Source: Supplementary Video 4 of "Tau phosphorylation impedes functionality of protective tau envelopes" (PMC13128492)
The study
The authors use purified proteins and cultured cells to ask how phosphorylation of tau, an axonal microtubule-associated protein, affects "envelopes", cohesive layers that tau molecules form cooperatively on microtubules. Outside envelopes, tau binds individually and diffuses.

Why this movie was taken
It is the control for a kinase-addition experiment; a companion movie uses active Cdk5/p35. No cells are present. Taxol-stabilized microtubules (porcine brain tubulin) are fixed to a coverslip and seen label-free by interference reflection microscopy (black). Fluorescent human tau made in bacteria, so with low phosphorylation, is shown in cyan (TIRF). Tau was incubated for about 10 min so that envelopes formed; then Cdk5/p35 inactivated at 95 °C was added at t = 0, with tau kept in solution. The caption gives 10 nM tau-GFP; the main text gives 15 nM, and the Methods 15 nM mNeonGreen-tau. Single panel, 91 frames, clock 00:00 to 07:30 min (about 5 s per frame). Scale bar 2 µm.

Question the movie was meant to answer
What happens to the extent of the existing tau envelopes over time after inactive kinase is added?

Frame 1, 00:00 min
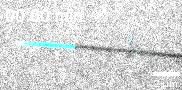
A single taxol-stabilized microtubule carries a tau envelope along part of its length, with the rest of the lattice nearly free of detectable tau. Tau binds the lattice through its microtubule-binding repeats and flanking regions. From other work, neighbouring tau molecules bind cooperatively into a cohesive layer that grows or shrinks mainly at its boundaries, while tau outside diffuses and soon unbinds. Because tau remains in solution, the envelope's extent reflects a balance between recruitment and loss at its edges. Phosphorylation probably shifts this balance by weakening tau's contacts with the lattice or with other tau. Heat-inactivated Cdk5/p35 should add no phosphate, so this control tests how the envelope behaves after the addition itself, without catalysis.

At the moment of addition, after about 10 min of assembly, bacterially made, low-phosphorylation tau forms one continuous, dense envelope about 4 µm long. It ends abruptly against at least 7–8 µm of microtubule visible only by interference reflection, and this sharp boundary fits cooperative assembly better than independent binding, which would spread tau along the whole lattice. The envelope's other edge is probably at or near the microtubule tip, leaving the inner boundary free to advance or retreat. A faint tau signal beside the uncovered lattice is too weak to call a second envelope.

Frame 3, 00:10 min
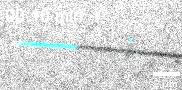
The tau envelope holds together through the first 10 s after heat-inactivated Cdk5/p35 is added. It remains one continuous, dense layer a little over 4 µm long, with the same abrupt inner boundary against nearly tau-free lattice. That boundary moves by no more than about 0.1 µm, which is below optical resolution, so there is neither growth nor retreat to report. The outer end fades into the overexposed background, so its apparent small changes are not reliable.

The absence of retreat or gaps suggests that adding the inactive protein and its buffer does not abruptly strip tau away or dilute it enough to break up the layer. Ten seconds is too short to exclude slow loss, because individual tau molecules could exchange with solution while the envelope's extent stays constant.

The faint tau spot keeps its place beside the lattice, next to a weak dark mark that crosses the microtubule. It could be tau on a short crossing microtubule fragment or tau stuck to the glass; a fixed position argues against a single molecule diffusing on the lattice.

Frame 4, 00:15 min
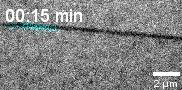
The tau envelope survives as one continuous layer, still bounded by nearly tau-free lattice, although the microtubule and its envelope are displaced together by well over a micron. The shared displacement, unchanged microtubule angle and altered interference contrast point to stage or focus movement, probably from handling or flow during the addition. If so, the protein may only now be reaching the chamber, which weakens the earlier inference that the envelope had already tolerated it by 10 s.

Tau signal is much weaker along the whole envelope and lies slightly to one side of the dark lattice, as expected if the microtubule was out of focus or moving between the two exposures. Dimming therefore cannot be read as tau unbinding.

The displacement carries the envelope's outer end to the edge of the imaged field. The dark lattice reaching that edge does not show bare microtubule beyond the envelope, and no change in total length can be judged here. The earlier placement of that end at or near the microtubule tip still stands.

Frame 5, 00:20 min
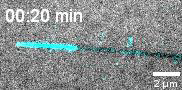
The tau envelope has come through the disturbance intact. It is again one dense, continuous layer with an abrupt inner boundary, about 4.5 µm long. Its strong signal returned within 5 s, as the microtubule shifted back into view, so the dimming at 00:15 was probably lost focus or TIRF illumination rather than tau leaving and reassembling. The inner boundary sits within about 0.1 µm of its place at 00:10, so the envelope has not yet grown; the slight extra length comes from an outer end that is now easier to see.

Sparse tau now shows along the uncovered lattice, including a weak patch about 2 µm long. This fits individual, non-cooperative binding, less dense than the envelope. The off-axis tau has brightened too, so better detection may explain part of it, but fresh tau arriving with the added solution could also contribute, since the same lattice carried no detectable tau at 00:00–00:10.

No lattice is visible beyond the outer end, which supports its lying at the microtubule tip.

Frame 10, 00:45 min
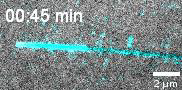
The tau envelope is now growing, and only at its inner boundary. That edge has advanced about 0.8 µm along previously uncovered lattice, taking the envelope from roughly 4.6 to 5.4 µm. Most of the gain came in the first 10 s, followed by slower creep. The outer end stays fixed, which supports its lying at the microtubule tip with no lattice left to cover. Because the microtubule holds still and the boundary stays abrupt, this is probably cooperative recruitment of tau at the edge rather than an effect of brightness alone.

Tau also accumulates on the lattice ahead, where the earlier patch has become a thin, nearly continuous coat, still much weaker than the envelope. Tau spots on the glass multiply too, so more tau is probably reaching the surface, perhaps from fresh tau in the added solution; better detection could contribute. A higher tau supply would favour both denser individual binding and edge growth. Heat-inactivated Cdk5/p35 has not prevented either.

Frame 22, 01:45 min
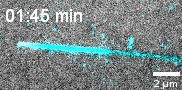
The tau envelope keeps growing into the uncovered lattice at its inner boundary, and does not merely creep as it seemed to before 00:45. That edge advances about 1.7 µm in this minute, taking the envelope from roughly 5.4 to 7 µm. The advance comes in bursts: the edge makes little clear progress from about 00:55 to 01:10, moves nearly 1 µm by 01:25, waits again until about 01:40, then steps forward. During the first pause the tau coat ahead is bright enough to blur the edge, so a small back-and-forth there cannot be excluded, but there is no sustained retreat.

The outer end holds its place, again consistent with a microtubule tip. Its paler look comes and goes with interference contrast, probably as the tip changes height, and does not show tau loss.

The tau coat ahead brightens slightly until about 01:15 and then levels off without becoming a second envelope, while tau spots on the glass become fewer. Growth therefore continues without a further rise in supply; a tau concentration above that needed to balance edge loss would suffice. Tau at the boundary probably captures molecules from solution or diffusing on neighbouring lattice. Inactive Cdk5/p35 leaves this low-phosphorylation tau able to extend its envelope.

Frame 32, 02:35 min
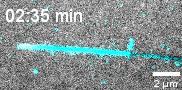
The tau envelope keeps spreading from its inner boundary, which takes in about 1.4 µm more lattice and brings the envelope to roughly 8.5 µm. The average rate, near 1.7 µm per minute, matches the preceding minute, but progress is again uneven: an early advance to 02:00, a near-standstill to about 02:10, a fast run of nearly 0.9 µm by 02:30, then a hold. Such pauses probably reflect chance variation in tau gain and loss at a small edge, or local lattice differences. The boundary does not clearly retreat. The coat ahead becomes weaker while the edge advances, so dense coverage still arises by extension of the existing layer and does not need a thickening coat.

The boundary has now reached the short, rod-like tau structure beside the microtubule, and the two are in contact. Its shape, roughly 0.9 µm long, and a dark crossing point seen before the envelope arrived suggest a tau-coated microtubule fragment touching or crossing the lattice. The hold at 02:30–02:35 coincides with contact, but whether this junction hinders the edge is not yet clear.

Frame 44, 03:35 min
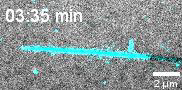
The tau envelope grows past the crossing point and onto the lattice beyond, so the junction does not block cooperative assembly. Its inner boundary advances about 1.4 µm, bringing the envelope to roughly 9.5 µm. About 0.5 µm of this comes in the first 10 s, immediately after the edge met the rod-like structure, so any hindrance at contact was brief. The edge keeps close to its earlier rate until about 03:15, then slows abruptly to about 0.4 µm per minute, without retreat. Recruitment still outpaces loss, but by much less.

Tau on the lattice ahead has faded to roughly half its 01:45 level, and several weak spots on the glass fade too, while one strongly stuck spot stays as bright as before. Single tau molecules made in bacteria stay on bare lattice for only about 4 s [PMC13714281], so the coat is constantly renewed and its fading is hard to explain by bleaching; less free tau near the surface is more likely. The edge nevertheless advanced at full speed during most of this fading.

The outer end looks 0.2–0.3 µm shorter, but its changing interference contrast makes tau loss uncertain. Over three minutes after addition, inactive Cdk5/p35 still has not halted envelope growth.

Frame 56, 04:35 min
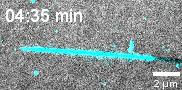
The tau envelope is still growing, but at the slow pace it took up around 03:15: its inner boundary gains about 0.45 µm this minute, roughly a third of the earlier rate, bringing it to about 10 µm. The edge moves in small outward steps without a sustained retreat and stays abrupt, so tau recruitment now exceeds loss only slightly.

Falling free tau, as molecules enter envelopes and stick to glass, could explain this. The coat on the lattice ahead keeps thinning, as this would predict, but it had been thinning well before the edge slowed, so the link is not proven. Less receptive lattice beyond the crossing is another possibility; in other work tau must compact the taxol-expanded lattice to bind cooperatively [PMC13619133], so local structure could matter. Residual kinase activity is unlikely after 95 °C, and the envelope shows no gaps or thinning. Earlier pauses were followed by renewed growth, so this may not be a lasting plateau.

The outer end shows strong tau again but stays about 0.3 µm inward of its place in the first minutes, where it has been since about 03:35. This could be the microtubule tip shifting or losing a little lattice rather than tau leaving.

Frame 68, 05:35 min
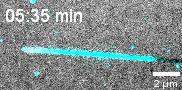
The tau envelope has almost stopped growing, so recruitment and loss at its inner boundary are now close to balanced. The edge creeps forward by no more than 0.2 µm by 05:05–05:20, then falls back to about where it began, leaving the envelope near 10 µm. It stays dense and continuous, so the slowdown looks more like a plateau than a pause.

Meanwhile, the rod-like tau structure at the crossing shrinks to a weak spot within about 30 s. It loses the part touching the envelope by 04:40, stays as a separate piece of about 0.6 µm until 05:00, then loses its far part by 05:05, leaving a spot in between. Tau on a microtubule fragment could be disassembling from both edges, as short envelopes would if free tau were falling, and the coat on the lattice ahead is still thinning. Alternatively, the fragment could be tilting out of the TIRF field or breaking down, since no clear lattice shows at its place afterwards. The adjoining envelope is unaffected, arguing against general tau stripping by inactive Cdk5/p35.

The outer stretch becomes paler as interference contrast brightens, probably because the tip lifts; its slight further inward shift of about 0.1 µm is not convincing tau loss.

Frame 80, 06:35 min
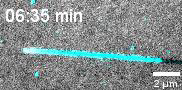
The tau envelope stays close to balance for most of this minute, then steps forward. The edge gains roughly 0.2 µm by 05:45, slips back to about its starting place by 05:55–06:00, and wavers within about 0.3 µm until 06:30. It then advances nearly 0.4 µm in one step at 06:35, bringing the envelope to a little over 10 µm. A boundary that moves both ways within seconds fits continuous tau capture and release close to balance, with chance fluctuations large relative to net growth, although shifts this small are near the limit of what can be resolved. The last step rests on one frame and may not persist.

The rod-like structure does not reform, and a tau spot beside the uncovered lattice vanishes by 05:50, probably through detachment or bleaching. Neither loss spreads to the envelope, which remains continuous. Tau on the lattice ahead keeps getting sparser.

The pale outer stretch briefly regains strong tau contrast at 06:15, supporting changing interference at a moving tip rather than tau loss. Inactive Cdk5/p35 still causes no sustained disassembly.

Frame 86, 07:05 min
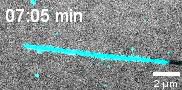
The tau envelope speeds up again, with recruitment clearly outpacing loss at its inner boundary. The edge advances about 0.5 µm in 30 s without visible retreat, bringing the envelope to roughly 10.7 µm. The step at 06:35 therefore persisted, and the near-balance before it was only temporary. Steadily falling free tau alone, which I suggested at 04:35, would not readily predict this recovery; local lattice differences or chance variation at the edge now seem more likely contributors. The lattice ahead still carries little detectable tau.

At the outer end, the microtubule tip swings sideways by about 0.3 µm between 06:55 and 07:00, and strong tau contrast returns along the formerly pale stretch. A loosely held tip probably settled closer to the glass, which supports changing interference rather than tau loss. A small tau bulge remains on the side the tip left, perhaps tau stuck to the glass. The envelope stays continuous through this bending, and inactive Cdk5/p35 still does not disassemble it.

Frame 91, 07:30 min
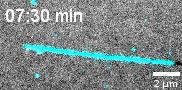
The tau envelope is still growing when the recording ends, with recruitment outpacing loss at its inner boundary. The edge gains nearly 0.4 µm by 07:20, briefly near its rate in the first minutes, then barely moves, for a total advance of a little over 0.4 µm. This return to a fast rate, with the lattice ahead almost free of tau, further weakens tau depletion as the main cause of the slowdown after 03:15; uneven lattice or chance fluctuations at the edge remain possible. The outer end stays fixed.

Over 7.5 min, the envelope lengthened from a little over 4 to about 11 µm, without gaps or sustained retreat. Low-phosphorylation tau therefore maintains and extends its layer after inactive Cdk5/p35 is added. Growth probably continues because assembly had not reached steady state after 10 min, perhaps helped by fresh tau; nothing here shows that the inactive protein promotes it. In the companion movie with active kinase, an envelope of about 2.4 µm shrinks steadily and is gone by about 04:05, and the tau on its bare lattice fades as well. Addition alone is therefore an unlikely explanation for that loss, though each movie shows one microtubule.

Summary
Tau binds microtubules through its repeats and flanking regions. From other work, neighbouring molecules cooperate to form a cohesive envelope that gains and loses tau mainly at its edges. Here low-phosphorylation tau, still supplied from solution, starts as one envelope a little over 4 µm long beside nearly tau-free lattice. A brief disturbance around 00:15, probably from the addition, leaves it intact. By 00:20 it is about 4.5 µm long, and its inner boundary then advances in bursts averaging roughly 1.7–1.8 µm per minute, reaching 8.5 µm at 02:35 and nearly 9.5 µm at 03:15. Individually bound tau appears on the lattice ahead after 00:20, peaks around 01:15 and then fades, never condensing into a second envelope, so coverage spreads by extension. Growth slows abruptly at about 03:15 and is close to balanced by loss from about 04:40 to 06:30, at about 10 µm. It recovers from 06:35, and the envelope ends about 11 µm long. The outer end, probably at the microtubule tip, shows no growth.

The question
After inactive kinase is added, the envelope persists and lengthens about 2.5-fold, without gaps or sustained retreat. The movie answers this clearly for this one microtubule: compare 00:20 with 02:35, 05:35 and 07:30. The gain far exceeds uncertainty from focus, drift and brightness.

As a control it is informative but partial. In the active-kinase companion, an envelope of about 2.4 µm shrinks and is gone by about 04:05, so addition itself is unlikely to cause that loss. No pre-addition growth rate is shown, so this movie cannot tell whether the addition changed growth. In another control, where tau is removed in the presence of deactivated kinase, envelopes shrink slowly from both boundaries over tens of minutes, so growth here depends on tau in solution. More microtubules are needed.

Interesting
Growth is one-sided. The outer end has probably run out of lattice, since no lattice shows beyond it; microtubule polarity could also favour one edge. This end drifts inward by roughly 0.3–0.5 µm over the movie, and the lattice end appears to move with the tau, so the tip probably shifts or shortens slightly. Polarity-marked microtubules with envelopes away from both ends would test this.

Edge speed falls several-fold at about 03:15, then recovers. The single-molecule coat, which should be renewed within seconds (dwell about 4 s in other work [PMC13714281]), fades gradually from about 01:15 and so suggests falling free tau. Its fading does not track the edge: growth was fast while the coat faded, and fast again when almost none was left. Simple depletion therefore fits poorly; lattice differences or chance fluctuations are possible. I am confident of the change, not the reason. Holding tau constant by flow and regrowing envelopes on the same microtubule would show whether slow sites recur.

A rod-like tau structure at the crossing shrinks between about 04:35 and 05:05, losing tau at both ends after the envelope has passed, while the envelope survives. It may be a short envelope disassembling from a microtubule fragment, or the fragment tilting away or breaking; confidence is low. Separately labelled tubulin and deliberately crossed microtubules would distinguish these.

